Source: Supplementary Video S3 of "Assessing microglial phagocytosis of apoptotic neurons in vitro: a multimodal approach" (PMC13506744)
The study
The authors set up in vitro assays in which primary mouse brain microglia are given UV-killed human SH-SY5Y neuroblastoma cells (the "dead neurons"), and measure phagocytosis by flow cytometry, immunostaining and live imaging.

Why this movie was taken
It is the dye-free version of the live assay. UV-irradiated neuroblastoma cells, pre-treated with Annexin V, which binds exposed phosphatidylserine, were added to cultured microglia. A companion movie shows untreated dead cells. Single phase-contrast panel with no fluorescent marker; the brownish tint carries no information. Neither cell type is labelled in the frames. The paper states one image every 2 min over 21 h, but the file repeats frames (672), so the time per frame is uncertain. No clock or scale bar is visible.

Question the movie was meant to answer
How do the cells in this mixed culture behave and interact over time when the dead cells carry Annexin V?

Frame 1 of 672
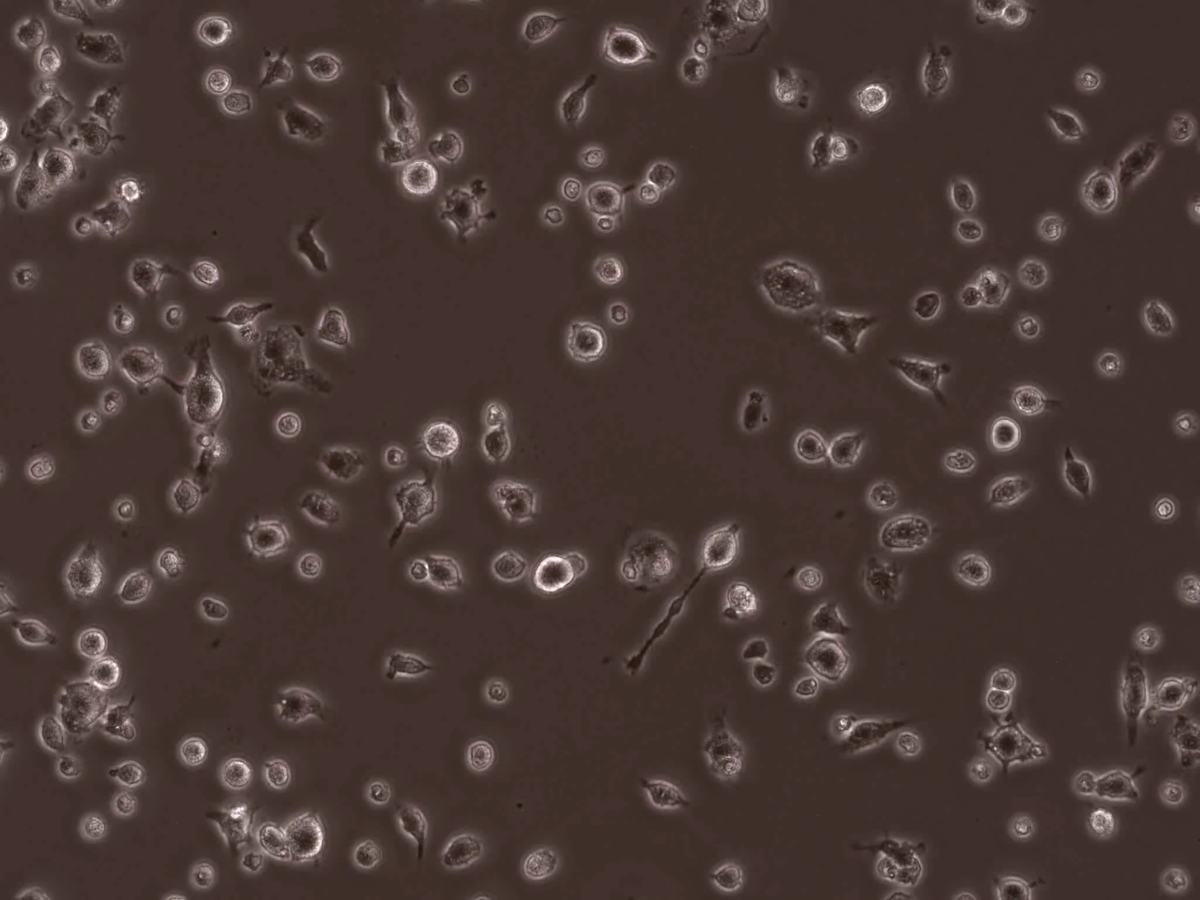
This culture pairs microglia, the brain's resident phagocytes, with UV-killed neuroblastoma cells that serve as their prey. In other work, a dying cell exposes phosphatidylserine on its outer membrane. Microglia read it directly through receptors such as BAI1 and TIM-4, or through bridging proteins such as Gas6 and MFG-E8 that link it to MerTK and integrins. Actin then pushes a phagocytic cup around the corpse, and lysosomes digest it. Annexin V covers phosphatidylserine, so if this is the treated culture, the movie asks how well microglia still find, hold and swallow corpses when that signal is masked. Other cues could still support uptake.

At this moment the two populations are mixed and sparse. The adherent, darker cells with tapered or branched processes are probably microglia; one extends a single long, beaded process, while others are broad with ruffled edges, so their shapes already range from polarised to spread. The small, round, refractile cells are probably dead neuroblastoma cells, though rounded microglia could look similar without a label. Many sit alone, while others touch process-bearing cells or lie in small clusters. Several large cells have granular or vacuole-like interiors, which may mean earlier uptake, but a single frame shows contact, not engulfment.

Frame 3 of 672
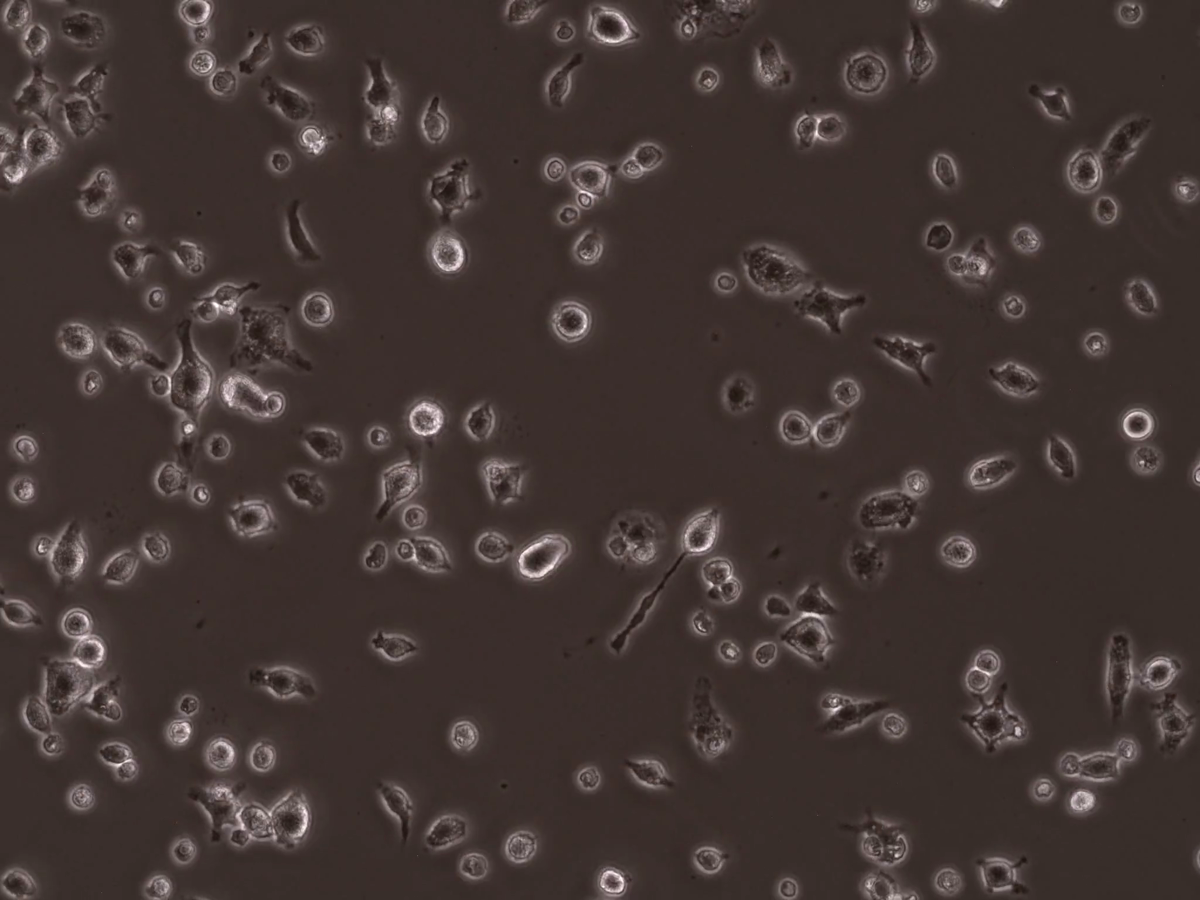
Over this short step the microglia mostly hold their ground and reshape their edges, while unattached cells are reshuffled around them. The whole field shifts together, so only movement relative to anchored neighbours counts. By that measure, a large refractile round cell has moved from beside a tapered cell to the lower process of a nearby branched one. A refractile body with a small round cell attached has appeared beside the broad ruffled cell. Such jumps suggest poorly adherent cells carried by the medium, so many early encounters are probably passive rather than the result of microglial chasing.

The attached cells remodel more gently: the broad cell's edge looks flatter and more angular, and the slender dark cell above it has straightened, probably through actin turnover. Small round cells now touch the large tapered cell and a bipolar neighbour, but their outlines remain separate. This shows contact or possible tethering, not uptake, and cannot yet reveal an Annexin V effect.

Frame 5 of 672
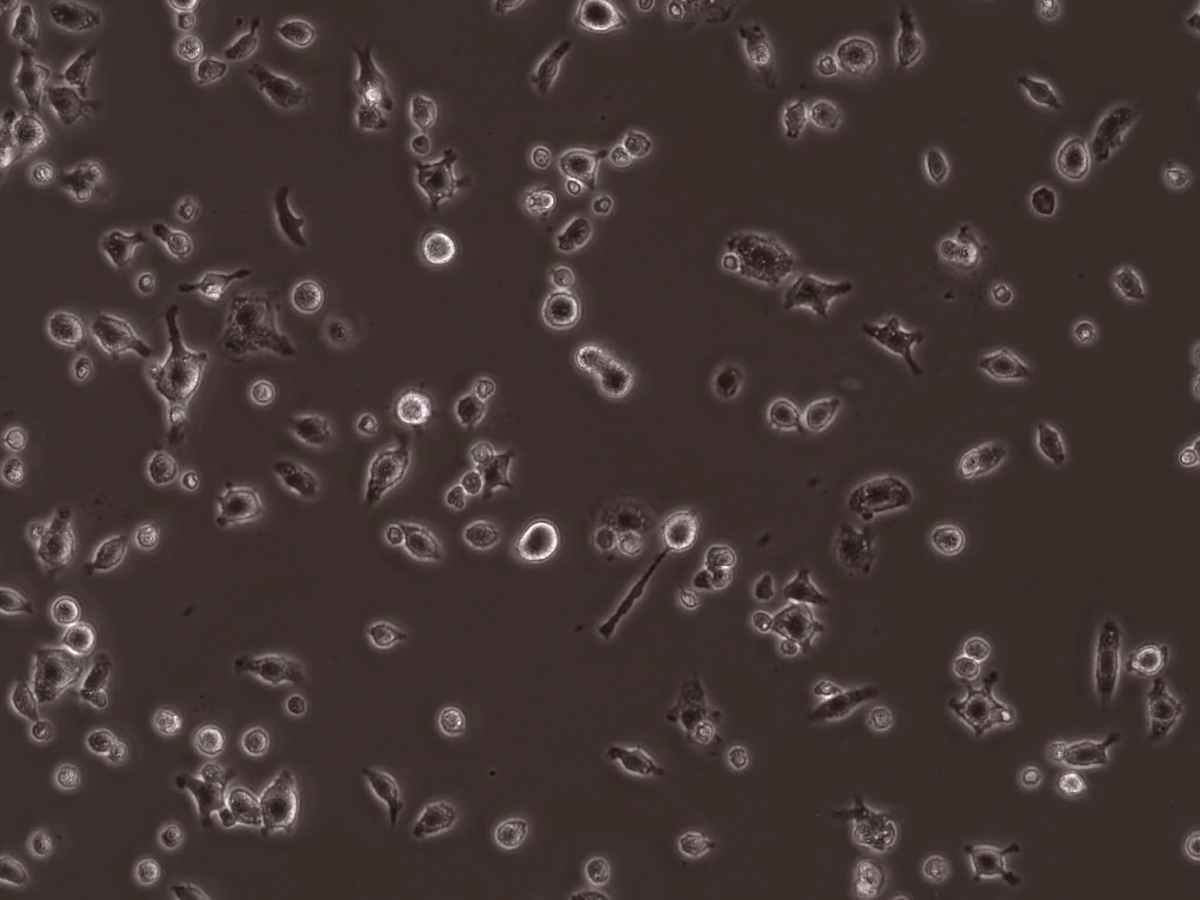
Loose cells keep colliding with anchored microglia, and only some of these contacts last. Measured against fixed neighbours, several small round cells, probably corpses, have gained partners: one now touches the large granular cell, two lie against a branched cell that had free corpses nearby, and three line the flank of an angular cell. Such clustering fits delivery by the medium followed by sticking, perhaps through integrins or residual phosphatidylserine recognition, but their separate outlines still argue against completed uptake.

Other contacts failed. The branched cell has shortened its lower process and now stands clear of the large refractile cell, and the refractile body beside the broad ruffled cell has gone. A similar dumbbell-shaped body now sits far away, possibly the same one, which would mean that contact was never a firm tether.

The cell with the long process has rounded its body and lost the faint distal strand, probably through actomyosin contraction and weakened adhesion.

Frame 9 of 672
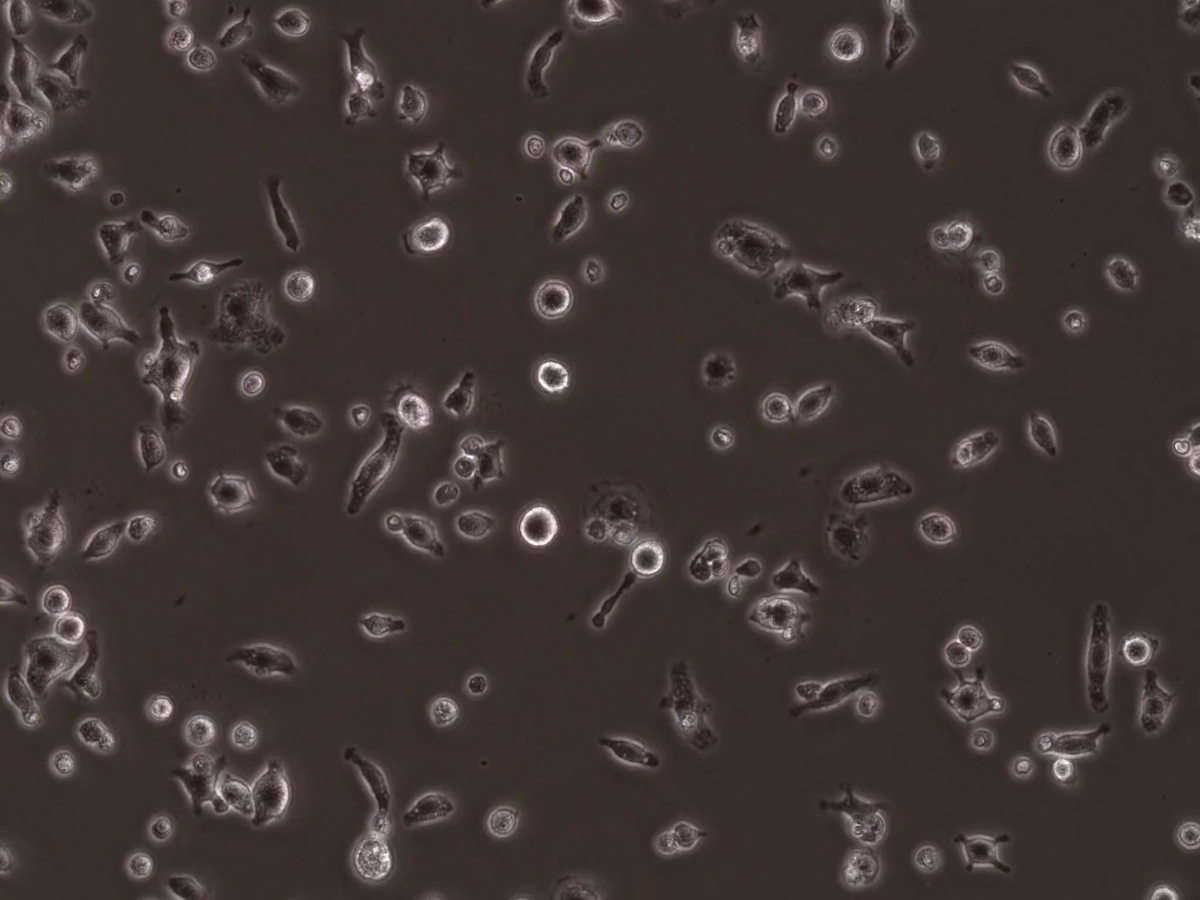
Some corpse contacts are moving toward closer association, and the microglia are now active enough to pull themselves along. The small round body at the end of the large granular cell no longer sticks out: it lies within that cell's outline and stays there, as expected if a phagocytic cup were closing over it. Phase contrast cannot exclude a corpse simply resting on top, so this is only a candidate for uptake. Other contacts are still reversible. One of the three round cells beside the angular cell has separated, and the dumbbell-shaped refractile body touched a pair of cells only briefly.

The cell with the long process corrects my reading of weakened adhesion: its tip stays anchored while the body travels toward it, probably drawn by actomyosin contraction.

The tapered cell has lengthened to reach its bright round neighbour. A large granular cell has just arrived against a slender cell's end, probably delivered by the medium; seen in one image only, this is a contact and not yet a tether.

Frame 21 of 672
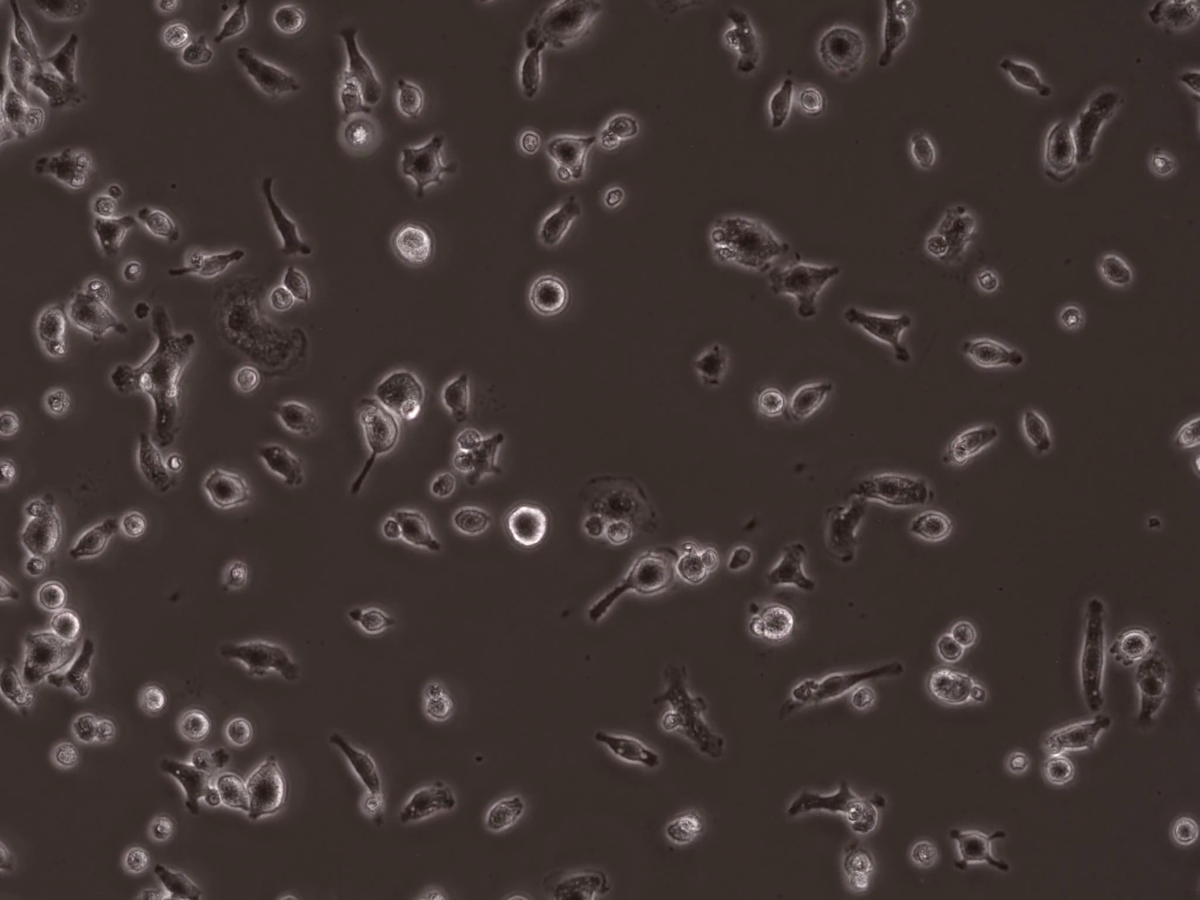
The microglia are now changing shape quickly, switching between spread and rounded states, and one contact has become a stronger candidate for uptake. A small round body beside the large tapered cell disappears from its free position, and a similar one then lies inside the outline of that cell's head. The cell meanwhile shortens, swelling at the front and narrowing to a thin tail, as front protrusion and rear actomyosin contraction would produce. Engulfment is likely but unproven, since the body could lie on top.

Its refractile neighbour flattens into a dark granular cell, and the cell with the long process also spreads its rounded body while its tail stays anchored. Refractile, round cells therefore include living, re-attaching microglia, not only corpses. Conversely, a branched cell beside two corpses abruptly withdraws its arms and rounds up.

The large granular cell that had touched the slender cell's end is gone by the next image, so the medium carried it off before any tether formed. Another refractile cell drifts past anchored neighbours without being caught.

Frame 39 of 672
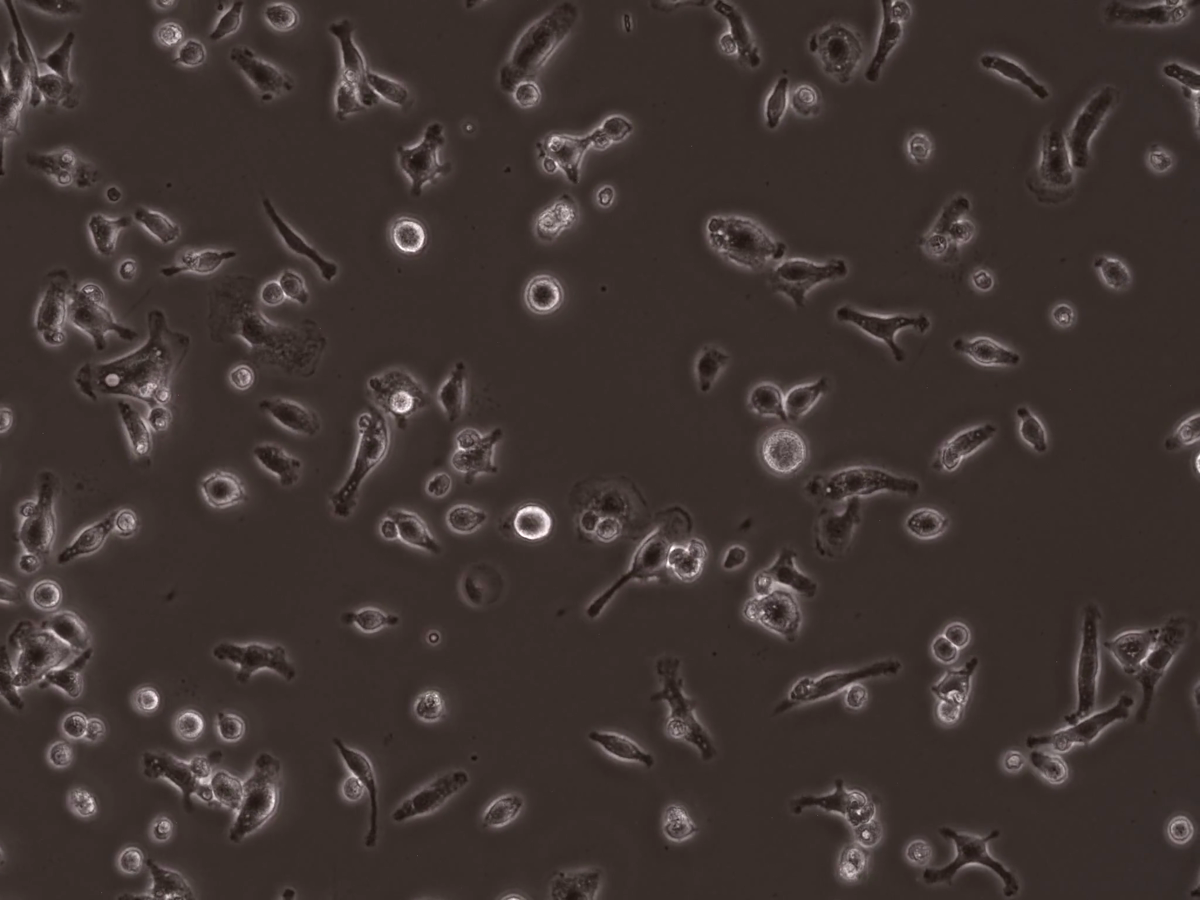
The microglia are mostly spreading and elongating now, and one is advancing around possible prey. The tailed cell, next to a thinly spread cell that already carries two round bodies, keeps its tail anchored and comes to touch a cluster of small round bodies. Late in the interval it pushes a thin, curved sheet forward along that cluster, probably a lamella driven by branched actin. This could be an early phagocytic cup or simply spreading; the bodies remain distinct, so uptake is unproven.

Other cells gain adhesion. A granular round cell nearby stays refractile for most of the interval, then flattens into an angular, attached cell. The branched cell at the far side fans out a broad lamella, with a bright round body inside its outline. A bright body also shifts from the edge of a spreading cell to over its interior, but its strong halo suggests it may still sit on top.

Several large refractile cells stay round and uncaptured, so proximity alone does not ensure pickup. No Annexin V effect can be inferred.

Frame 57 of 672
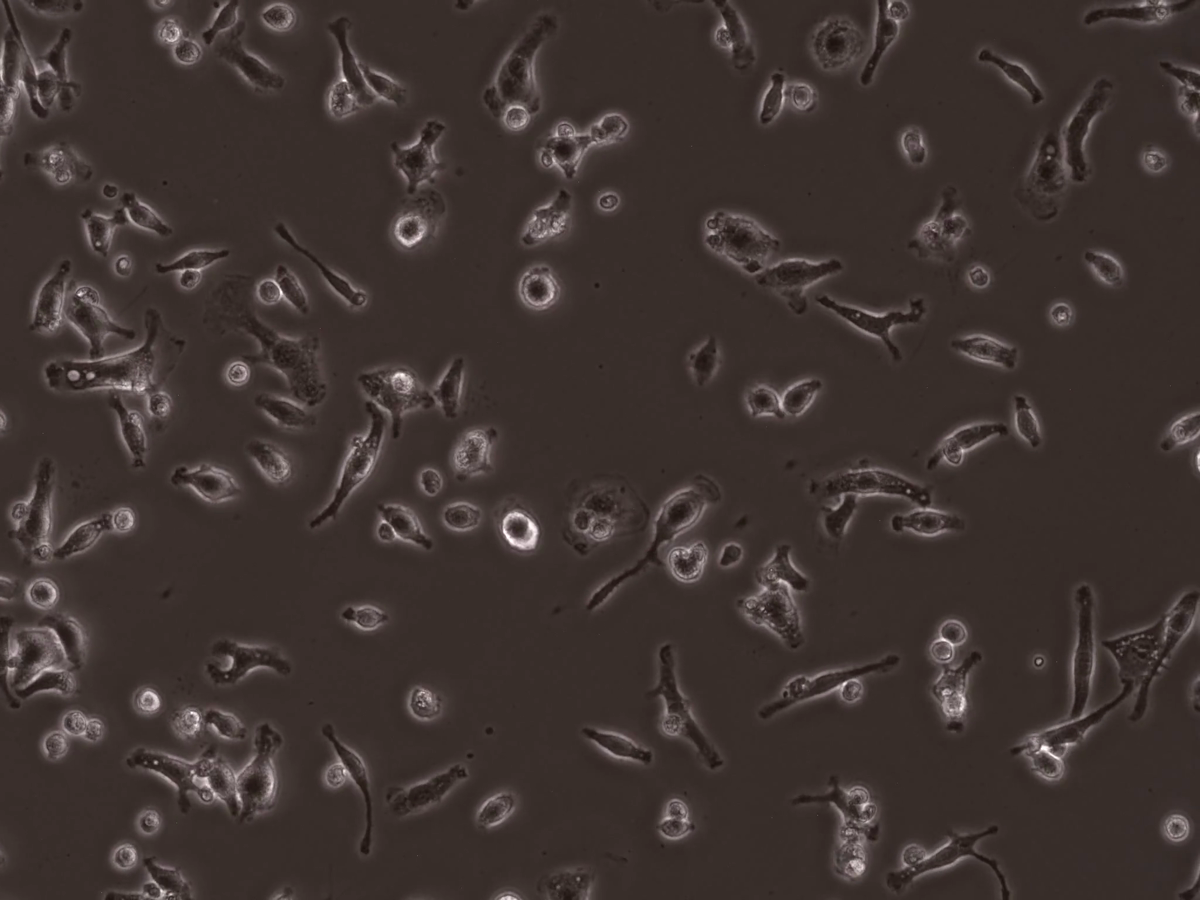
The microglia are mainly gaining adhesion and polarising, and several cells that could have passed for corpses now prove able to spread. One bright round cell below a branched neighbour extends a thin lamella that comes and goes before widening to one side. The brightest round cell, near the vacuolated spread cell, likewise grows a faint skirt, and two oval cells flatten into spindles. Actin-driven protrusion and new integrin adhesions probably pull them down.

The tailed cell corrects my possible-cup reading: its curved sheet advances past the cluster, which remains a distinct refractile mass beside its neck, so the sheet was probably a migratory lamella.

An angular cell is a better uptake candidate, because its round bodies lose their separate outlines as it becomes rounded and granular, although rounding alone could obscure them. The bright body over the spreading cell still shifts about, as surface-held prey might. A large refractile cell touches a pair, then drifts away uncaptured.

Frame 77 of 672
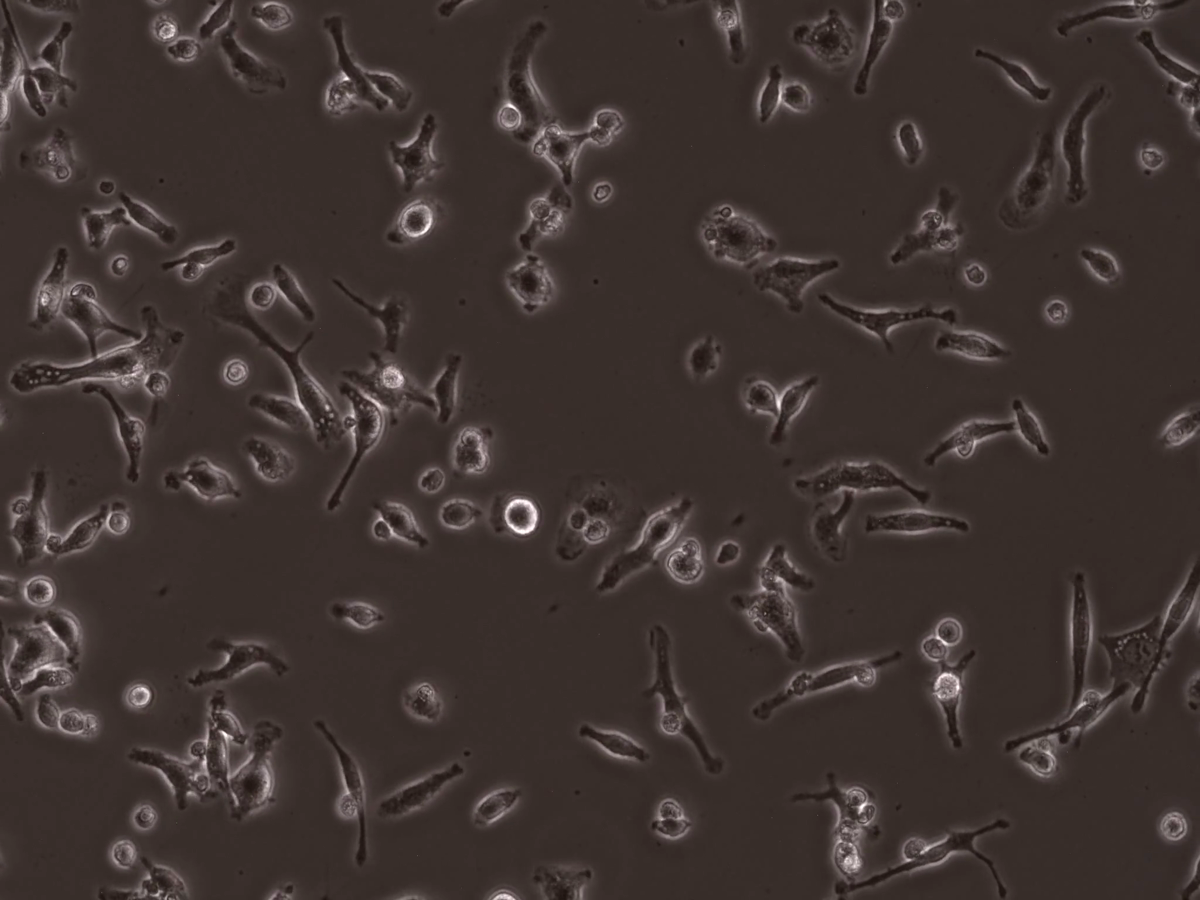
The microglia are now migrating more directionally, and two of them leave or bypass possible prey. The broad ruffled cell gathers its sheet into a long spindle. Its vacuolated front advances to a tapered neighbour while its rear stays extended, as front actin assembly and rear anchorage would allow. The tailed cell loses its forward sheet, and its body shifts back along the thickening tail, probably reversing polarity. Its refractile cluster is left standing clear, so that long contact did not lead to uptake. Another large cell lengthens to a branched neighbour, leaving a round body at its flank.

A slender curved cell near the lower edge keeps hold of the round body beside it, which slides along its flank and partly overlaps its outline but keeps its own edge. Firm surface tethering fits better than engulfment.

A round cell flattens into an angular one, but the brightest round cell stays rounded despite its skirt, so attempted spreading does not always succeed.

